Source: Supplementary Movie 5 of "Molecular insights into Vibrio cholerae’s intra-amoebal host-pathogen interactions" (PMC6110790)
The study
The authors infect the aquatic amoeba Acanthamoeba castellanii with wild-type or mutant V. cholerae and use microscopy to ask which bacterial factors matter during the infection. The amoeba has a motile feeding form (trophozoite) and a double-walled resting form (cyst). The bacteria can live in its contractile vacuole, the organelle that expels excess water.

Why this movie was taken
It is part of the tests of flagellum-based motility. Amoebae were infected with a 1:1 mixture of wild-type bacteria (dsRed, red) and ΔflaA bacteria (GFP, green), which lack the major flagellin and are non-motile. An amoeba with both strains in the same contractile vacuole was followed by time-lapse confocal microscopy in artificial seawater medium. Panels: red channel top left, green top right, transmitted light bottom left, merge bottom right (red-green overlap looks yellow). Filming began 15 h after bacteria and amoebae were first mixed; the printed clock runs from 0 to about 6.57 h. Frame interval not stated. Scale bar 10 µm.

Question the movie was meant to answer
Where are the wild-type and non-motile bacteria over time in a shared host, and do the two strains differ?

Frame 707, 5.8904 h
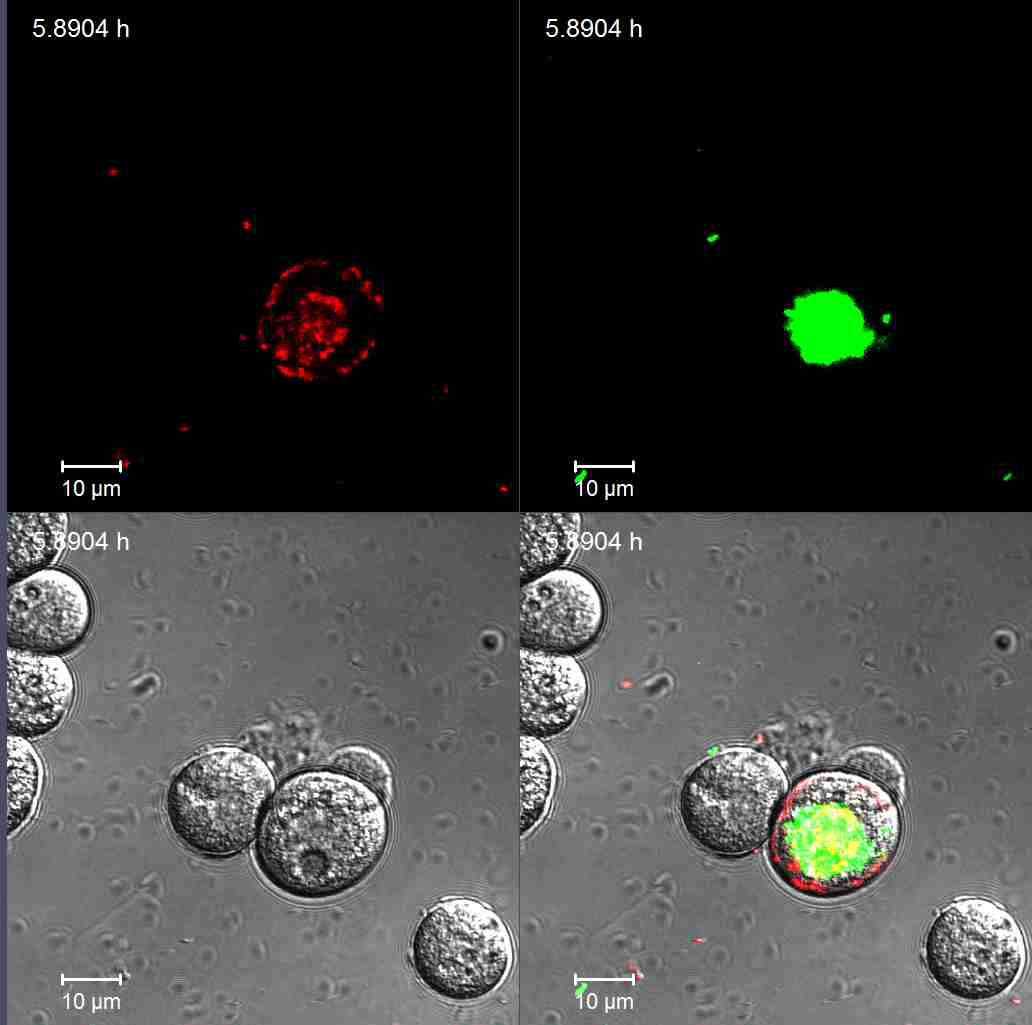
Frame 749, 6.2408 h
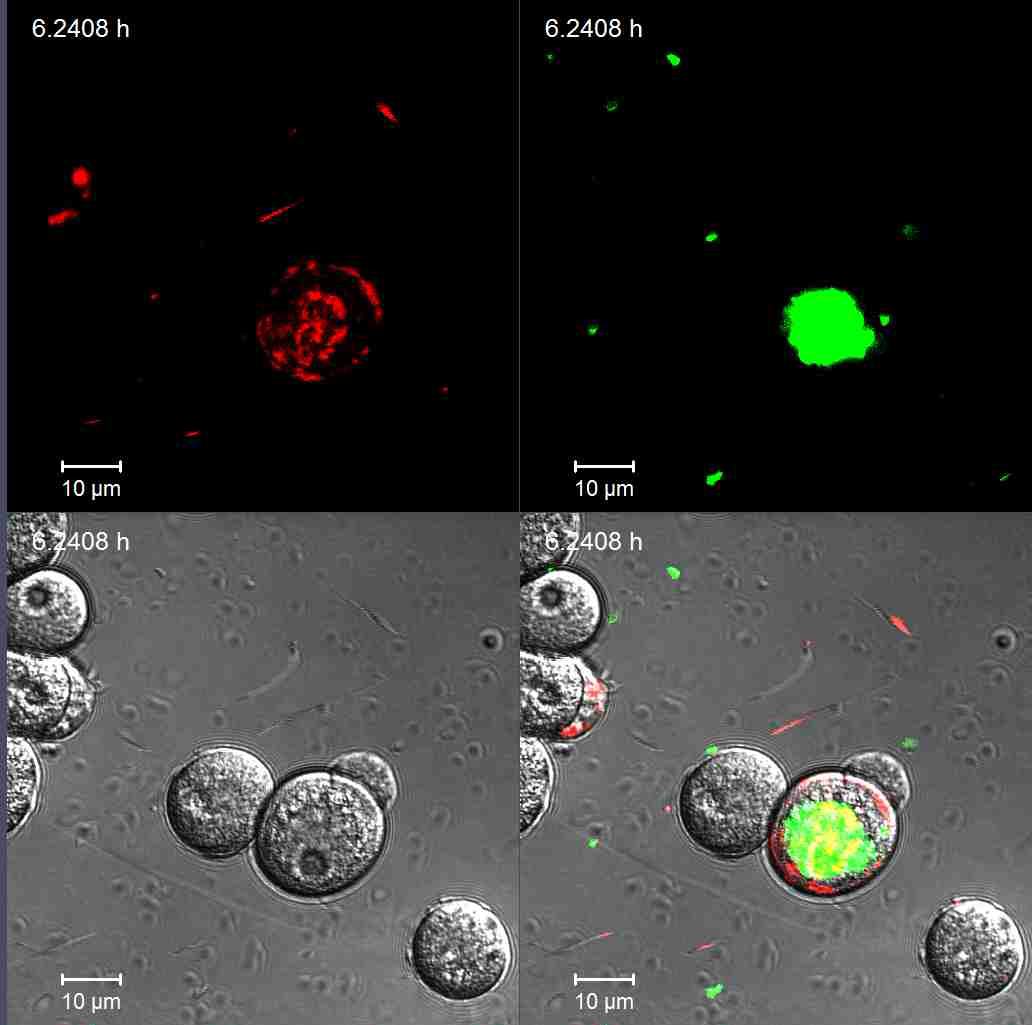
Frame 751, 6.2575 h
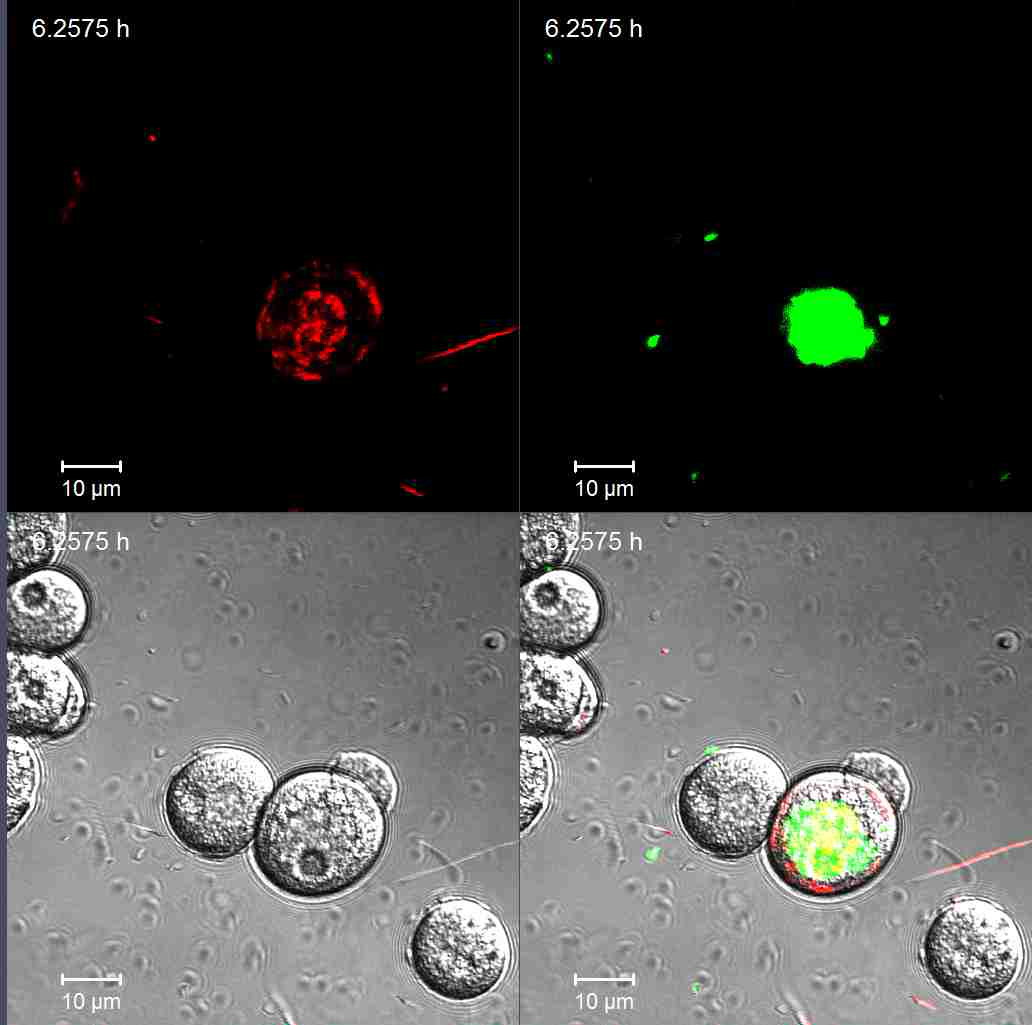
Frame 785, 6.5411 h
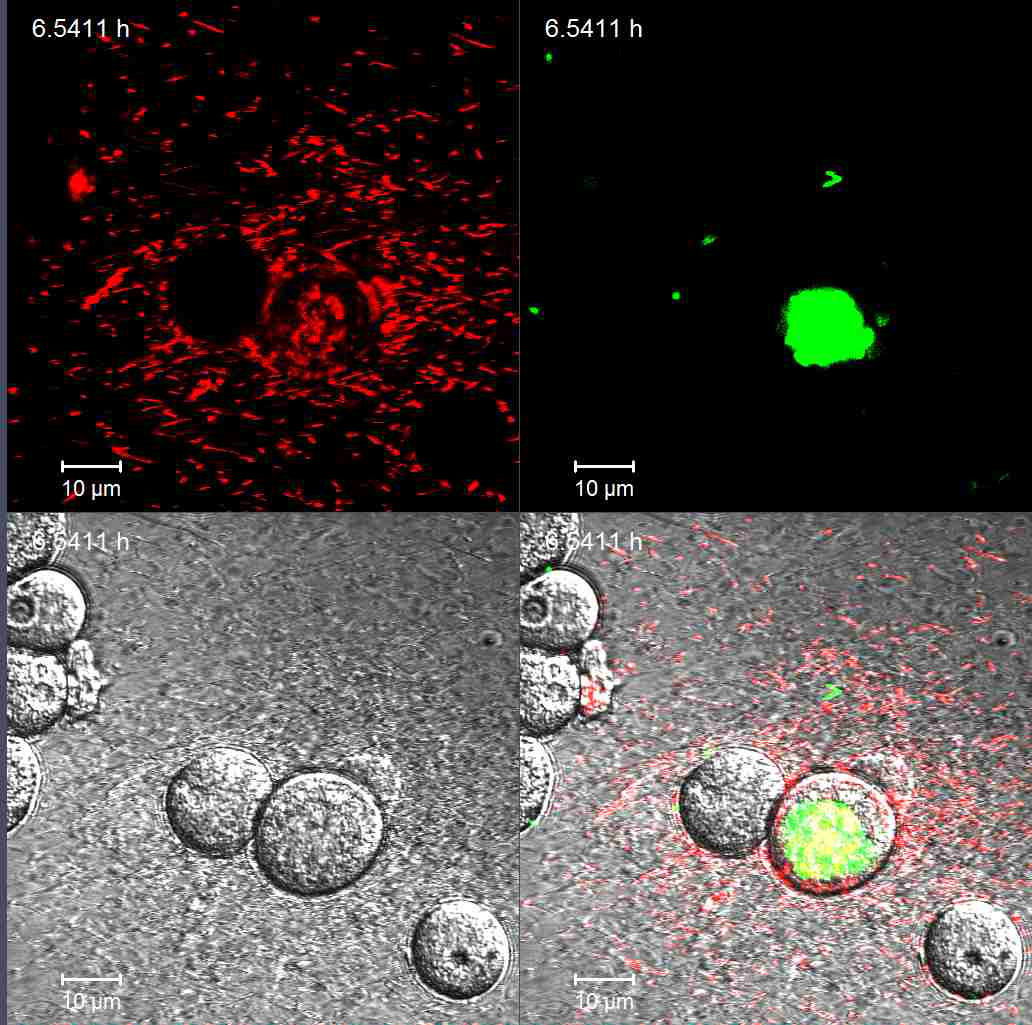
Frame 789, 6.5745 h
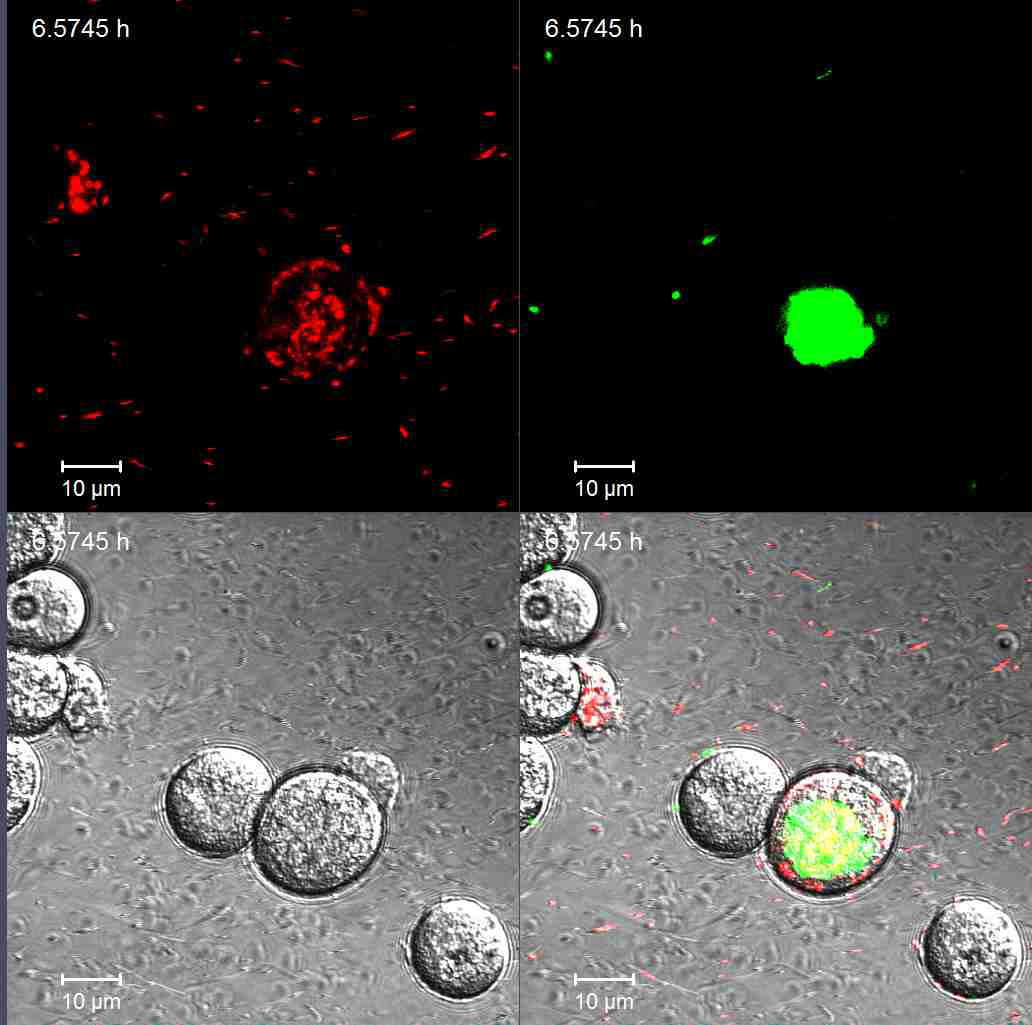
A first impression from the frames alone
The extracellular wild-type flood may be too large for the host to have supplied, so it could be a chemotactic swarm or another amoeba lysing. Seen: more than 200 dsRed cells, many streaked, fill this plane at 6.54 h and fall to about 40 two minutes later. The dsRed ring and central patches inside the host are not measurably dimmer afterwards, and the round neighbour stays a dark void within the cloud. Inference: a 10.5 µm spherical vacuole encloses about 600 µm³, so it could hold only several hundred to about a thousand tightly packed bacteria of both strains. If the cloud extends many plane-thicknesses above this field at similar density, it could exceed the host's whole wild-type load. Fast swimmers crossing the plane during a slow scan would inflate the count, so this budget is rough. Established: marine bacteria can swarm by chemotaxis around a leaking or lysing protist and then disperse within minutes. A brief leak of nutrients from the host could therefore draw wild type inward and leave non-motile ΔflaA unaffected, giving the same picture as release. Lysis of an amoeba above the plane is the other rival.

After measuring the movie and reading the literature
Bacterial cloud around amoeba cyst may be gathering
In the one event filmed, swimming cholera bacteria crowd around an infected amoeba cyst for about five minutes while the red bacteria visible inside it do not measurably decrease, so part of the cloud may have been drawn in from the surrounding water rather than released as the paper says; where the cells came from was not tested.

Where the cloud's bacteria came from cannot be tested in this file: there is no origin label, z-stack or leakage dye, and the only available direction test showed no net inward flow. What follows concerns one event in one host and one optical plane.

The cloud is real. Red objects outside the host stay near 7 for over six hours (maximum 24), then climb to 353 and fall to 69. Movie 7, the same event every 30 s, shows a rise over about 3.5 minutes and a fall over two, incomplete when filming stops. Transmitted light shows the same wave. Two neighbouring round cells remain dark voids, and free green, non-motile cells do not increase.

It is centred near this host. Red cover falls from 35% beside the wall to 4% beyond 45 µm; the best-fitting centre is 2-8 µm from the host's, though the fit is broad. By eye, a dark vacuole in the host fades just before the surge, consistent with membrane failure; the automated check was spoiled.

The host is not seen to empty. Core red is 84-88 before and 87 after. But its pattern changes: core correlation drops from about 0.93 to 0.85, and the ring rearranges, so some exit is likely. Movie 6 shows that redistribution is detectable, but whole-host red hardly changed there, so it is a weak control for loss.

The numbers are awkward for release alone. The authors counted 194±60 bacteria in one vacuole; one plane here shows 388 red objects. With assumed scan inflation and section thickness, a 5-µm layer holds about 1,000 cells and a 35-µm hemisphere about 4,700, against roughly 800 of both strains for a vacuole this size (inference). Swimmers should also leave the field in seconds.

I favour gathering, at 0.6: the cyst leaked or lysed, and free motile bacteria, plausibly abundant after infection at MOI 1000, came in and dispersed. Non-motile cells could not join, giving the same red-only picture as selective escape. The paper's release reading keeps 0.25; a cytosol packed with red cells out of plane, or a cloud about 3 µm thick, would rescue it. Near and far shells rising together fit both.

Fig. 6c and Movie 7 show this event as lysis and spread; I found no cell budget or chemotaxis alternative in the passages read. Similar gathering is reported around a diatom, so this would be a new case of known behaviour. The separate finding that non-motile bacteria stay in the ruptured vacuole is unaffected.

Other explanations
(a) Mainly release from this cyst, the authors' reading, 0.25. For: cloud centred near the host; vacuole fades just before; ring and core patterns change; on the left side in the fall phase, streaks lean in the outward sense if the scan runs downward (backslash fraction 0.35±0.08, about 1.9 SE; not seen on the right, 0.53±0.07). Against: no drop in visible host red; estimated number above a vacuole's load unless the cloud is only about 3 µm thick; persistence for minutes. It survives if the cytosol was packed: the model includes growth there and a whole 22-µm cyst at 1.35 per µm³ could hold ~8,000 cells, although the imaged plane does not look packed with red.

(b) Another amoeba lysing above the plane, or a drifting mass, 0.08. Against: cloud centre near this host, its vacuole fades first, no debris arrives. Not excluded, since only one plane was filmed.

(c) Gathering by oxygen attraction, speed change or surface trapping instead of nutrient chemotaxis, 0.06. Not separable here.

(d) Imaging artefact, 0.01. Smooth over 10 frames, present in transmitted light, voids preserved.

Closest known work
Nearest opened: PMC10653928 (passages). Alteromonas swims chemotactically towards a single diatom cell and its exudates/lysates, accumulating over about two minutes after a long lag; the authors liken it to the response to lysing diatoms. Same: motile bacteria gathering at a failing protist. Differs: diatom host, no intracellular bacteria. What is left as new: a possible case with V. cholerae around its own amoeba host, and that it would confound a release assay.

PMC6110790 (opened; source): same event, read as release.

PMC12423644 (passages): theory of bacterial response to short pulses from lysing algal cells.

PMC12175539 (passages): marine bacteria lysing protists; nothing on swarming in what was read.

PMC3812023 (search abstract only): Legionella grown in amoebae becomes chemotactic; different question.

PMC4760798 (Smriga 2016, title seen) and PMC2393791 (identified from memory): attempted, not in the open collection, so untested.

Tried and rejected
Streak slope as inward/outward test: early rise, left 0.62±0.10 and right 0.57±0.13; peak 0.48 and 0.47; fall, left 0.35±0.08 and right 0.53±0.07. No consistent flow, and direction is ambiguous for cells faster than the scan. Order of near and far shells: rise together, does not discriminate. Apparent green rise (2 to 31 objects): a mask including the panel edge; gone with the corrected mask. Automated vacuole contrast: confounded by a display-brightness change near 6.26 h, so it does not confirm the fading seen by eye. Movie 6 as a loss control: only shows redistribution, with falling saturation (36% -> 3%).

